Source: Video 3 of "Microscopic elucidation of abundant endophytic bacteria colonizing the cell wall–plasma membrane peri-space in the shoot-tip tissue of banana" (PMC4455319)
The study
The authors use fluorescent stains and live confocal imaging on fresh, unfixed tissue from banana shoot tips, with electron microscopy in support, to look for bacteria living inside the plant (endophytes).

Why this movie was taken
It is one of several time-lapses of the main cultivar, Grand Naine. A thin hand-cut section (about 50-100 µm) of inner leaf sheath was mounted with SYTO 9 (green), a nucleic-acid dye from the Live/Dead bacterial viability kit that the authors use to label live bacteria; it can also stain plant nuclei to some extent. Single panel, confocal microscope, 488 nm excitation, ×63 objective. Captured over 30 s and converted to avi with ImageJ; the authors say such files play about five times faster than real time. No clock or scale bar is visible in the frames supplied; the text at lower right in the last frame is a copyright mark.

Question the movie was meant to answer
Where in the tissue are the SYTO 9-stained particles, and do any of them change position during the recording?

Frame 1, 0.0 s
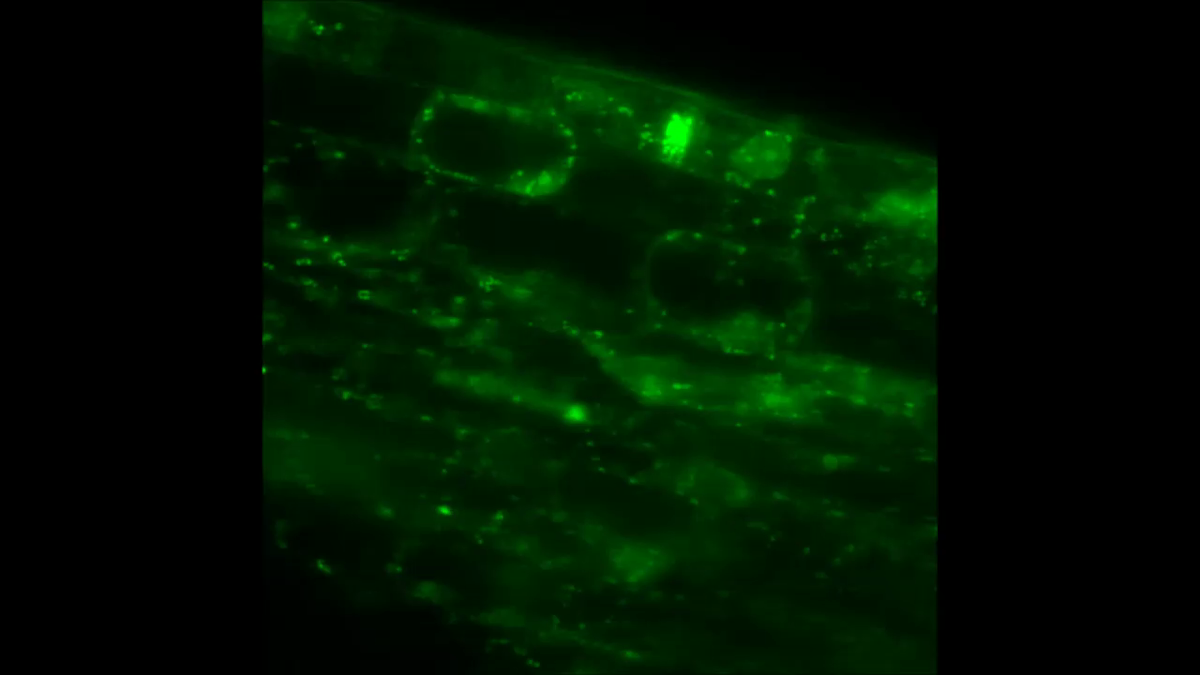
This is living banana leaf sheath, whose elongated cells each press a thin layer of cytoplasm against the wall around a large central vacuole. In living plant cells generally, myosin motors pull organelles along actin through that layer, so anything suspended in it can be carried along. SYTO 9 binds nucleic acids: it would label bacteria and also nuclei. DNA in mitochondria and plastids is a possible target too, although a later banana study saw those organelles stain only after detergent permeabilization (PMC4038436). The recording asks where the stained particles sit and whether any move, by swimming, streaming or Brownian jitter.

At the start, many small particles, about a micrometre or less across, are labelled across the tissue. Around at least two large cells near the tissue's outer edge they line a rim enclosing a dark interior, roughly 25 µm long in the first cell. A separate depth series of this field shows such rims through several micrometres of depth, so the particles form a shell around each cell. That fits peripheral cytoplasm around an unstained vacuole, but the narrow space between wall and membrane fits as well. Deeper in, particles form rows along the cells' long axis. The larger, diffuse rounded bodies are probably nuclei or pooled cytoplasm; the intensely stained block near the edge could be a condensed nucleus or a dense particle cluster. Dye and size alone cannot separate bacteria from organelles, and one frame says nothing yet about motion.

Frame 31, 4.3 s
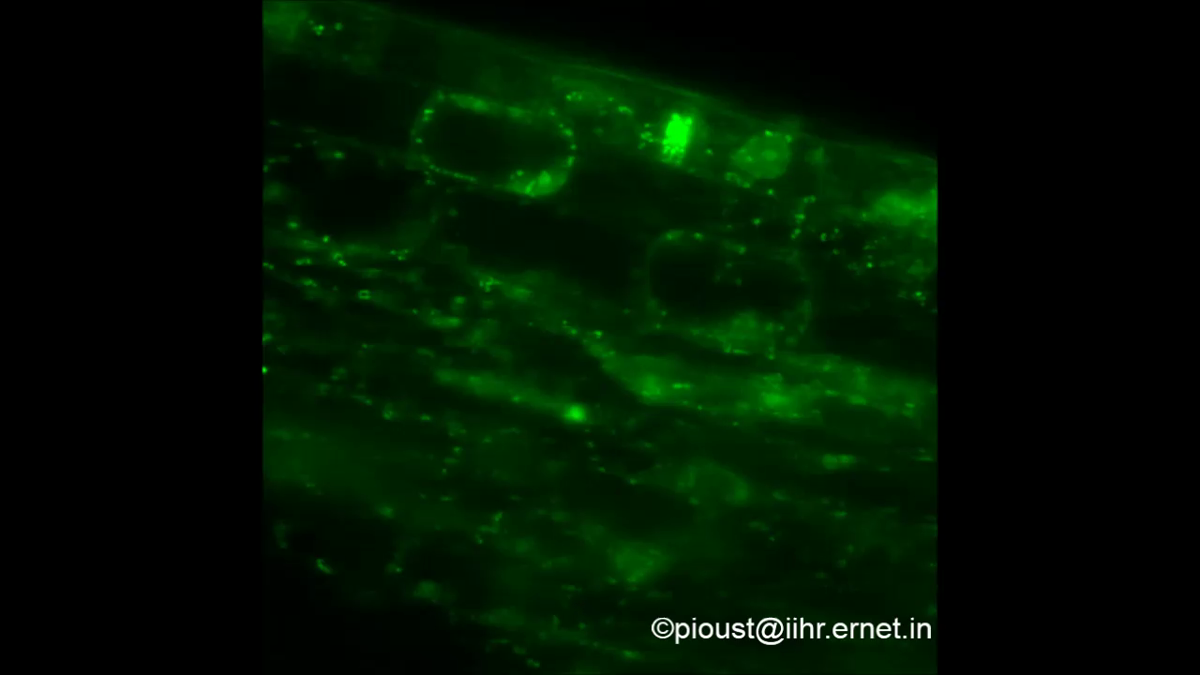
In the deeper elongated cells, two labelled particles travel in opposite directions while most of the stained material stays put, so transport is local from the outset. In a lower file, a strongly stained particle runs toward the limit of the field, covering about 2.4 µm in each of its first two recorded steps and then about 5 µm in each of the next two. It is dim and spread out at 2.6 s and lost soon after, as expected if it leaves the focal plane. In a higher file, a second particle comes in from the limit of the field at 1.3 s and runs the opposite way, along the cell's long axis, until it slows and dims at about 3.1 s. Their neighbours do not follow either one, which argues against both section drift and one shared current. Runs that speed up, slow and stop fit an organelle, or a carried bacterium, hauled by myosin along actin; a swimming bacterium remains possible, since the path alone cannot tell them apart.

In the higher file, a small rounded body also creeps inward during the first two seconds, partly separating from its neighbours. By contrast, the particles lining the rim of the large cell near the tissue edge hold position, as does the dense block, so that cytoplasm is either locally quiet or its particles are anchored. True speeds remain uncertain because playback may be accelerated.

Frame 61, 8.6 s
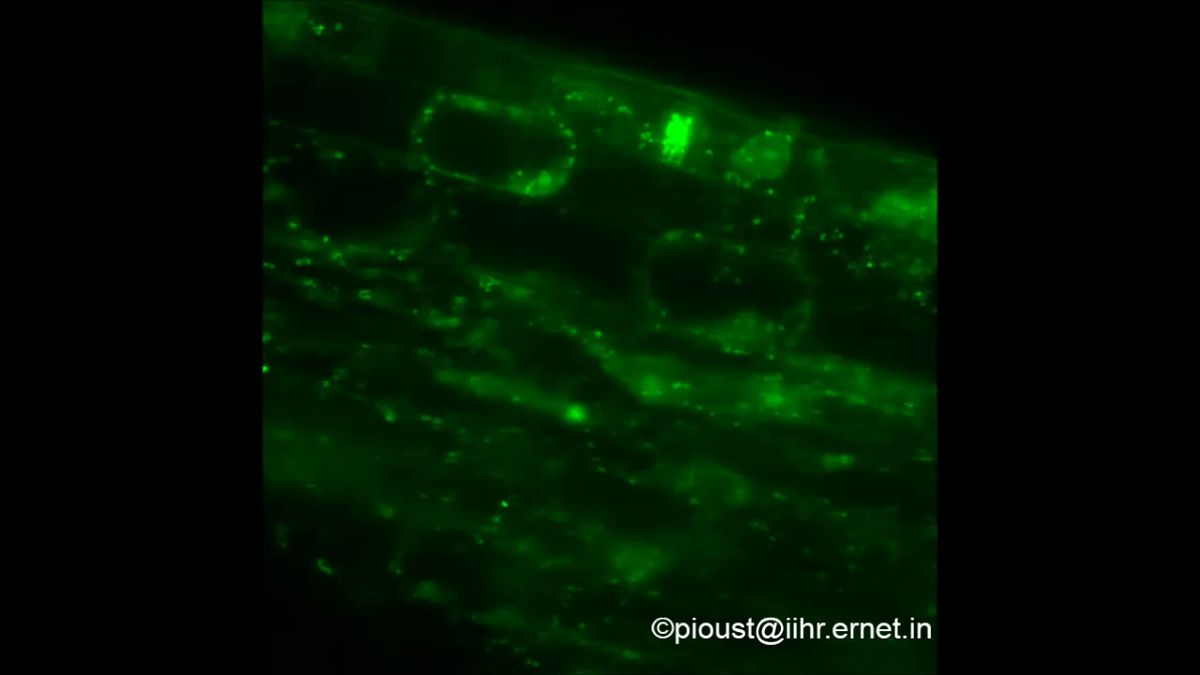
Another labelled particle follows the same inward route in the higher of the deeper files, which suggests a lasting track rather than a chance path. It first shows at 6.9 s beside a strongly stained spot that stays put at the limit of the field, then moves inward in even steps of about 2.5 to 3 µm until 8.6 s, near the start of a row of particles joined by a faint strand. In that same row, farther in, a broad, dim body creeps the other way from about 5 s onward, toward the limit of the field. Opposite movements within one row are hard to explain by a single current. They fit organelles, or bacteria carried like them, pulled by myosin along actin filaments of opposite polarity; independent swimming is not excluded.

In the lower file, a compact, strongly stained particle appears abruptly at 8.0 s beside an existing small cluster and has shifted by about a micrometre at 8.6 s. With no track leading to it, it probably rose into focus or moved quickly between recorded images; division cannot be inferred.

The rim of the large cell near the tissue edge and the dense block remain still, so transport is selective within the tissue.

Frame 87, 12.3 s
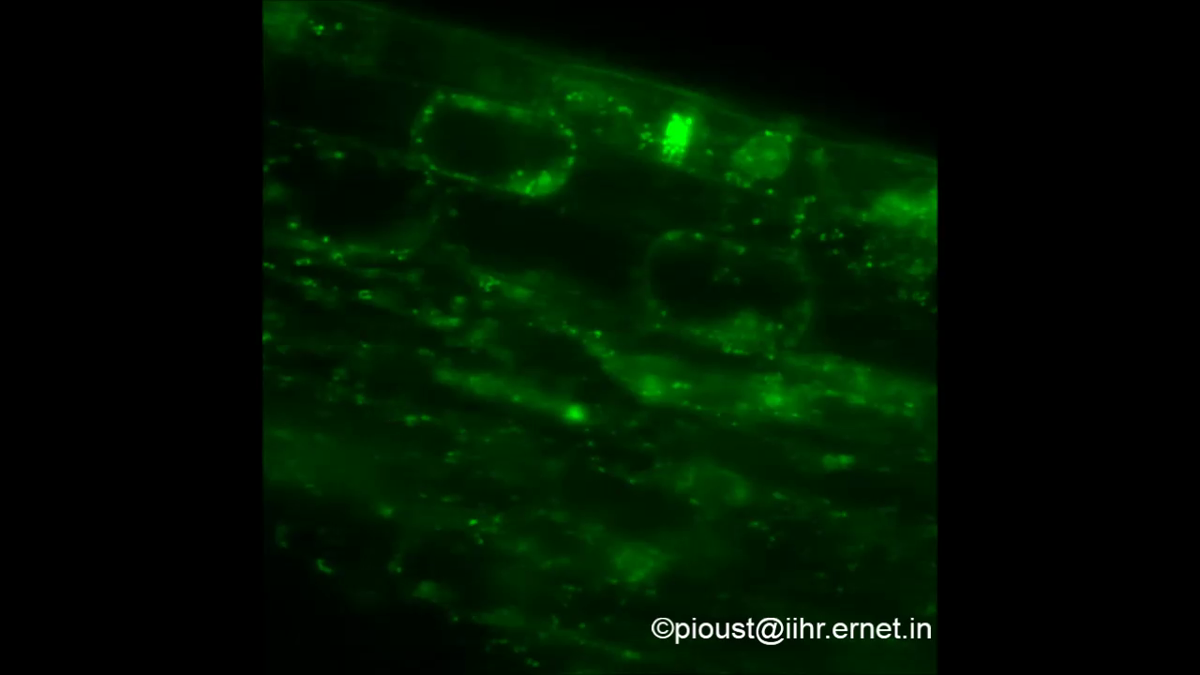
Labelled particles now pass one another in opposite directions within a single row of the deeper cells, which cannot be one shared flow. In the higher file, a body creeping outward comes into sharp focus at 9.3 s and runs toward the limit of the field, reaching the rounded body at the head of the row by about 10.4 s. That rounded body meanwhile creeps inward, closing on a fixed, elongated particle. Behind it, the traveller that entered at 6.9 s keeps advancing along the linking strand, more slowly and more faintly. In other plant cells, actin bundles provide opposite directions of travel side by side, as for mitochondria in root hairs (PMC3953408), and that could explain this traffic; actin is not seen here.

In the lower file, the compact particle beside the small cluster passes it on a curving path, then runs along the cell's long axis toward the limit of the field, about 2 µm per recorded step at its fastest. It nearly stops at 11.7 s and dims. This start, run and pause resembles myosin-driven cargo, although a bacterium swimming and then lodging against something could look similar.

The bright spot at the limit of the field, stationary until now, fades between 9.9 and 11.7 s, so it has probably left focus or moved off. The rim of the large cell, the dense block and a curved, rod-like particle deeper in stay fixed.

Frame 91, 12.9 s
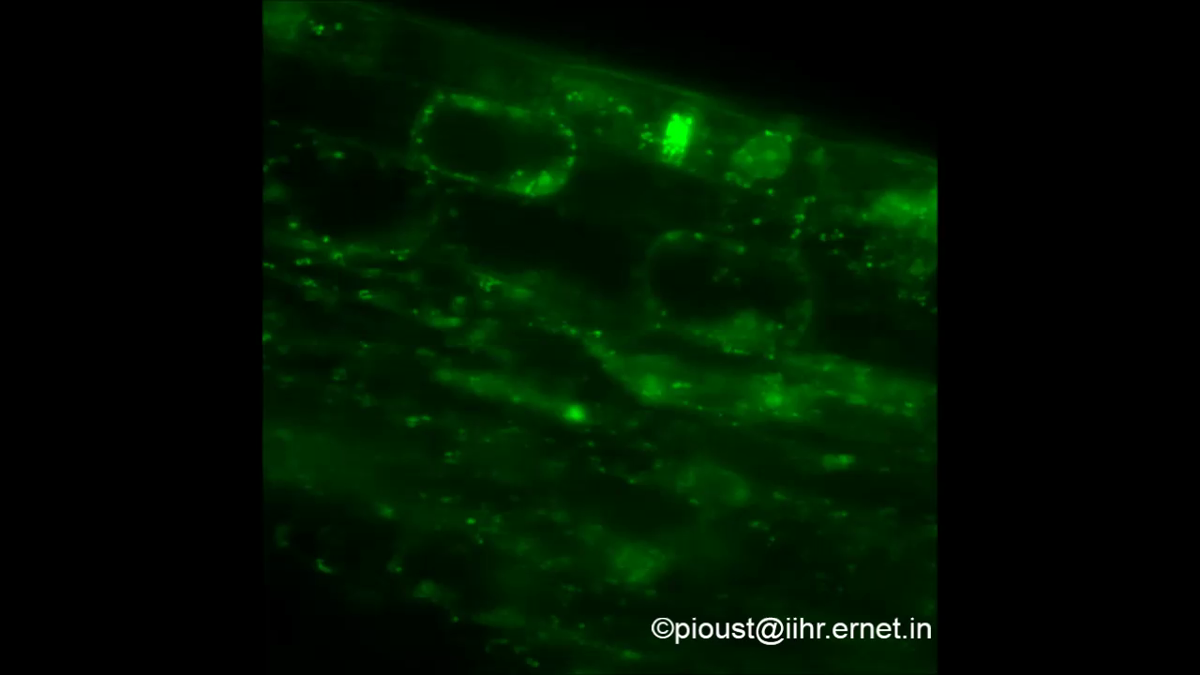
The deeper elongated cells keep moving material at a slow pace; this interval is too short to tell a pause from ordinary creep. In the higher file, the traveller that entered at 6.9 s moves inward by about a micrometre along the linking strand, growing dimmer and broader as it probably leaves focus. The rounded body at the head of the row also edges inward and resolves into a few spots. Neither moves faster or slower than it did just before, so the transport here has not stopped.

In the lower file, the compact particle that nearly halted at 11.7 s stays within a fraction of its own width and keeps dimming, so it is held or stalled, for example by a motor that has let go of its track or by contact with some structure. A bacterium lodged against something would look the same.

The rim of the large cell near the tissue edge, the dense block and most other particles keep their places, so the section itself is steady.

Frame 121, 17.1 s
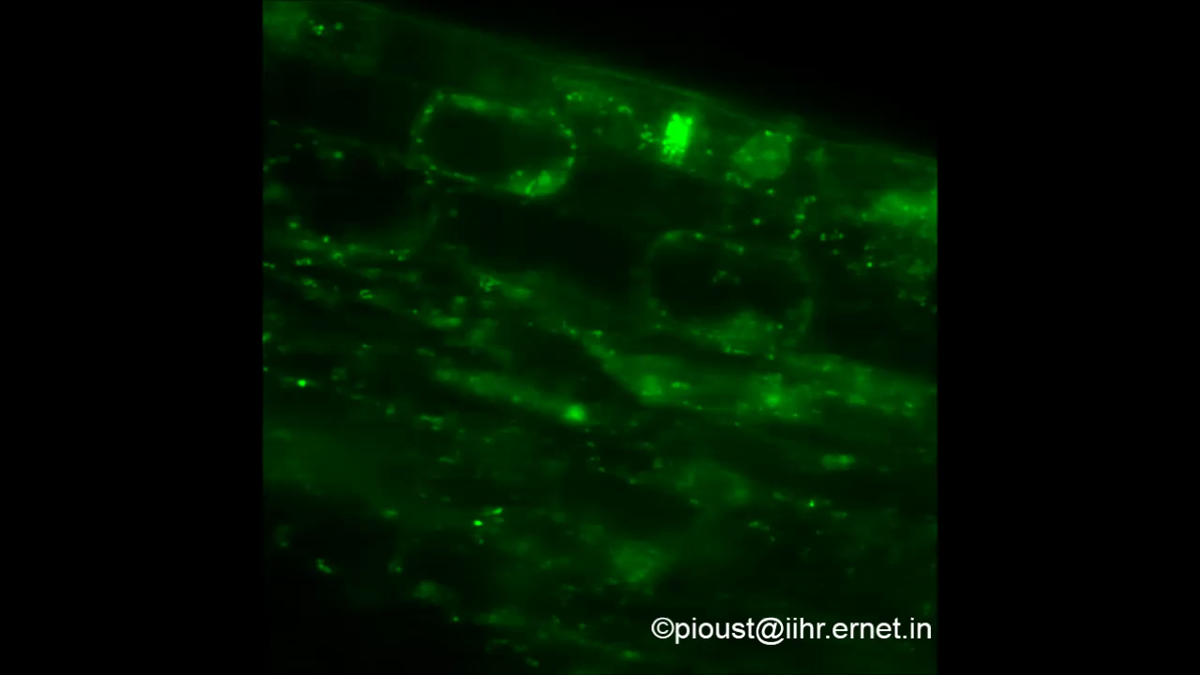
A further labelled particle joins the inward route in the higher of the deeper files, while the slower bodies ahead of it have never stopped creeping inward. The newcomer, strongly stained and compact, enters at the limit of the field at 14.7 s and advances roughly along the cell's long axis in fairly even steps of about 1.2 to 1.6 µm. It is the third particle to come in this way, and the one that entered at 6.9 s is still moving slowly ahead of it. All three therefore probably used one persistent track, such as an actin bundle in a cytoplasmic strand, although swimming in a narrow channel could trace the same line. The head of the row reaches the fixed, elongated particle and rearranges around it, so the row is not rigidly anchored.

In the lower file, the particle that had run out and stalled now reverses: from about 15.4 s it glides back toward the small cluster it left, brightening as it goes, probably because it returns to focus. One member of that cluster also brightens sharply at 16.6 s almost in place, most likely by rising into focus; division or new dye uptake cannot be inferred. A reversal along the same line fits cargo switching tracks or direction, but a bacterium can reverse too. The large cell's rim, dense block and curved rod stay fixed, which argues against drift of the section.

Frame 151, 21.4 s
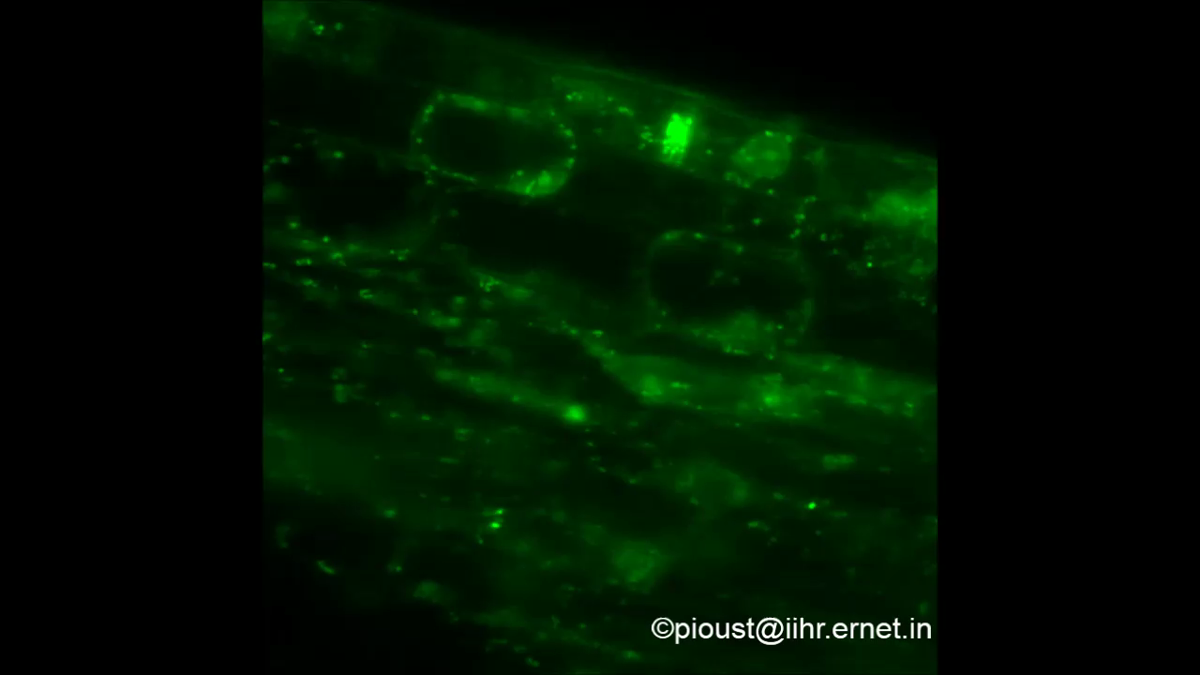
Traffic on the inward route now shows a reversal, so particles there are not simply swept along. The particle that entered at 6.9 s sharpens at 19.0 s, steps inward by about 2 µm, stalls beside the fixed, elongated particle, then heads back toward the limit of the field by 21.4 s, dimming as it goes. The traveller that entered at 14.7 s pauses between 17.9 and 18.4 s and moves on. At 19.6 s its sharp spot, about 1 µm wide, gives way to a dim body about twice as wide that keeps most of the total signal and continues inward, as expected if it is leaving focus. Farther ahead, another body likewise changes from sharp to broad as it advances along the row. Another small particle starts inward from the limit of the field at 19.6 s in short, even steps. Different paces and a reversal on one route fit motor-driven transport on persistent tracks, probably actin, better than a uniform current.

In the lower file, the returning particle glides on until it lies beside its partner in the cluster, about 4 µm from where it stalled. This slow return suggests transport, but carried bacteria, organelles and slow bacterial motility remain possible. The large cell's rim and the dense block stay put.

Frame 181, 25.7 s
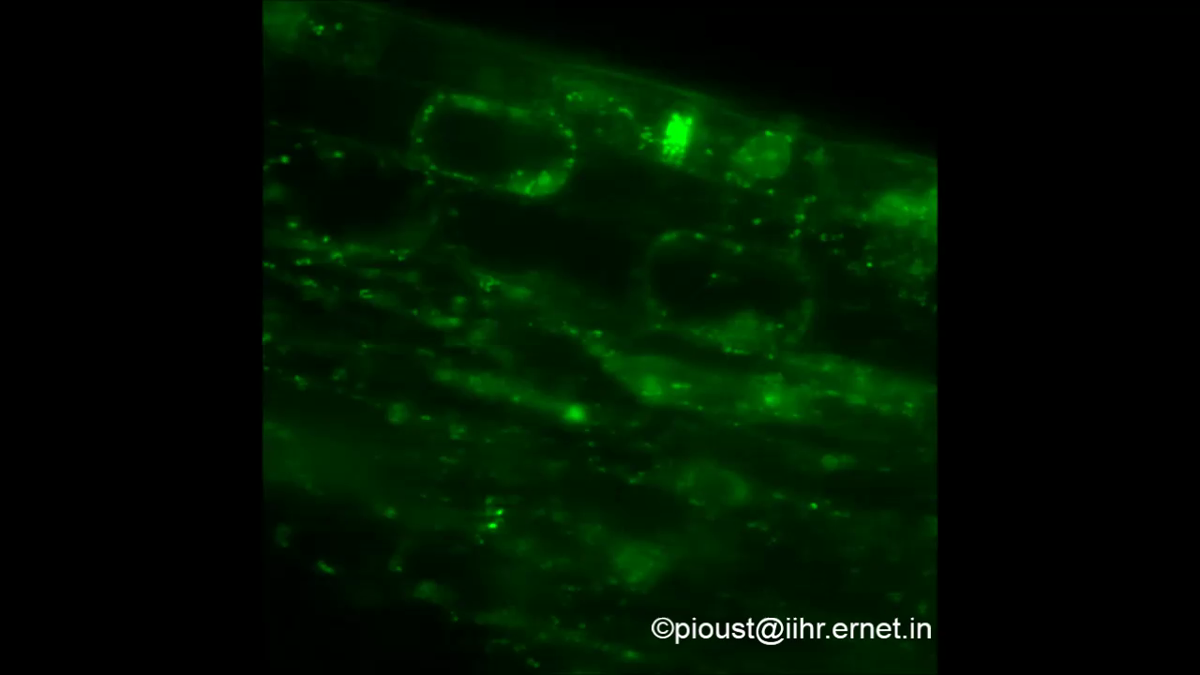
The broad, dim body on the inward route is probably the small particle that entered at 14.7 s, now out of focus, rather than a new kind of cargo: it has been followed without a break since it was a sharp, micrometre-sized spot. A swollen organelle or a loosened clump would be a less simple explanation. It appears 2 to 3 µm wide and moves inward through the whole interval, fastest between 22.7 and 23.3 s, slowest at about 24.6 s, then steadily at about 0.8 to 1 µm per recorded step. Head-on, the compact particle that had turned back moves outward until 22.7 s and is overtaken by the body at 23.3 s, after which the two cannot be told apart. Opposing travel in one file is what motor-driven transport along actin would allow and a single current would not, although two swimmers could also meet in this way.

Ahead, an elongated particle in the same row holds its place, so the body closes on it. Behind, a loose group of small particles enters at 22.7 s, advances until about 24 s and then almost halts.

In the lower file, the paired particles stay together. In another deep file, a faint body moves about 3 µm along the cell's long axis after 23.9 s. Elsewhere, a bright particle fades almost in place after 24.6 s, probably leaving focus. The rim of the large cell and the dense block remain fixed.

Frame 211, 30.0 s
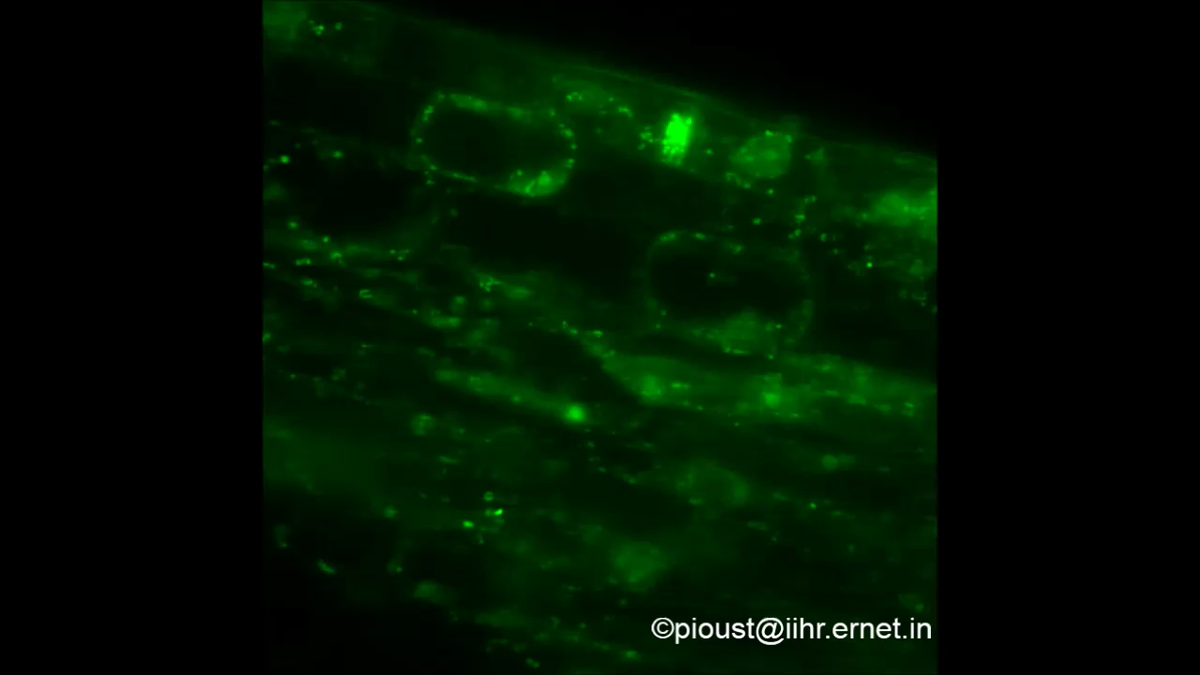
The deeper elongated cells end the recording still moving material in opposite directions in different files, so activity has not run down. On the higher route, the broad body keeps creeping inward, mostly by a little under 1 µm per recorded step with one brief slowing at about 28.1 s. The elongated particle ahead holds its place even as the body overlaps it. Whether they touch or only cross at different depths is unclear, but the particle was not swept along.

In the lower file the pair splits: the particle that had run out, stalled and come back now sets off again along the same line, slowly until 28.1 s and then by about 0.8 µm per recorded step, while its partner stays. By 30.0 s it is back within about half a micrometre of the place where it stalled before. The same particle has therefore shuttled out, back and out again, and its parting from the partner is separation, not division. Repeated use of one short path suggests a guiding track or a confined channel; myosin-driven transport or a bacterium moving within that channel could both explain it. A small ring-like body becomes distinct beside them, probably by coming into focus.

The large cell's rim and the dense block never moved, so SYTO 9-labelled particles do relocate, but only some, and their identity remains open.

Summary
The banana sheath cells hold SYTO 9-labelled particles in two settings. Around large cells near the tissue's outer edge, particles line a rim beside an unstained interior, probably peripheral cytoplasm around a vacuole; in the clearest of these cells the rim kept its place from 0 to 30.0 s, as did the dense block nearby, although the block's core is too bright to judge movement inside it. In the deeper elongated cells, a minority of particles moved, mostly along the cell's long axis, in runs, pauses and reversals. On one higher route, particles entered from the limit of the field at 1.3, 6.9, 14.7, 19.6 and 22.7 s, while others on that route travelled outward at about 5-10 s and 21-23 s. In a lower file, one particle left on a single run before about 3 s, and another ran out after 8.0 s, stalled by 11.7 s, glided back from 15.4 s and set out again after 25.7 s. In plant cells generally, myosin hauls organelles along actin in this way, so host transport probably explains much of the traffic. Neither actin nor myosin was labelled, and bacterial swimming is not excluded.

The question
The movie answers the question partly. It clearly shows that some stained particles change position: compare the lower-file particle at 8.6, 12.9, 21.4 and 30.0 s, and the traveller on the higher route at 14.7, 19.0 and 25.7 s. The steady rim and dense block in the same frames argue against section drift. Typical steps were about 1 to 3 µm per recorded image, and up to about 5 µm, using the scale bar of a depth series of the same field; true speeds are uncertain because playback may be accelerated. Location is clear only at tissue level: particles line the large cells near the edge and form rows in the deeper files. With no membrane or wall marker, cytoplasm cannot be separated from the narrow space outside the membrane. Nor does the movie show whether the moving particles are bacteria or organelles, or whether they move themselves. A later banana study reports that mitochondria and plastids do not take up SYTO 9 without permeabilization (PMC4038436), which favours bacteria but was not tested in this section.

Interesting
1. Successive particles share one route, yet some travel it the other way and one turns back. This suggests persistent tracks that allow both directions, such as actin bundles of opposite polarity (direction certain, cause moderately confident). Latrunculin B or a myosin inhibitor should stop host transport but spare swimming bacteria; an actin marker could show the tracks. In banana, unstained particles seen in bright field kept moving under such drugs (PMC4038436), but those may not be the ones labelled here.

2. Rim particles stay still while deeper ones move. They may sit outside the membrane or be anchored, or sectioning may have halted streaming in those cells (stillness certain, cause unknown). Inside the second large cell a particle does creep by about 2 µm between 13.6 and 30.0 s. Plasmolysis with a membrane dye would locate the rim particles; propidium iodide and intact tissue would test injury.

3. Apparent size changes as particles move. The traveller that entered at 14.7 s was about 1 µm wide, then at 19.6 s became a dim body about twice as wide that kept most of its total signal. Defocus is the simplest reading, so the broad bodies need not be plastids or clumps (one continuous track, confident; defocus, moderately confident). Fast z-stacks would remove this ambiguity; mitochondrial and plastid markers with bacterial 16S rRNA FISH on the same fixed section could identify the particles.

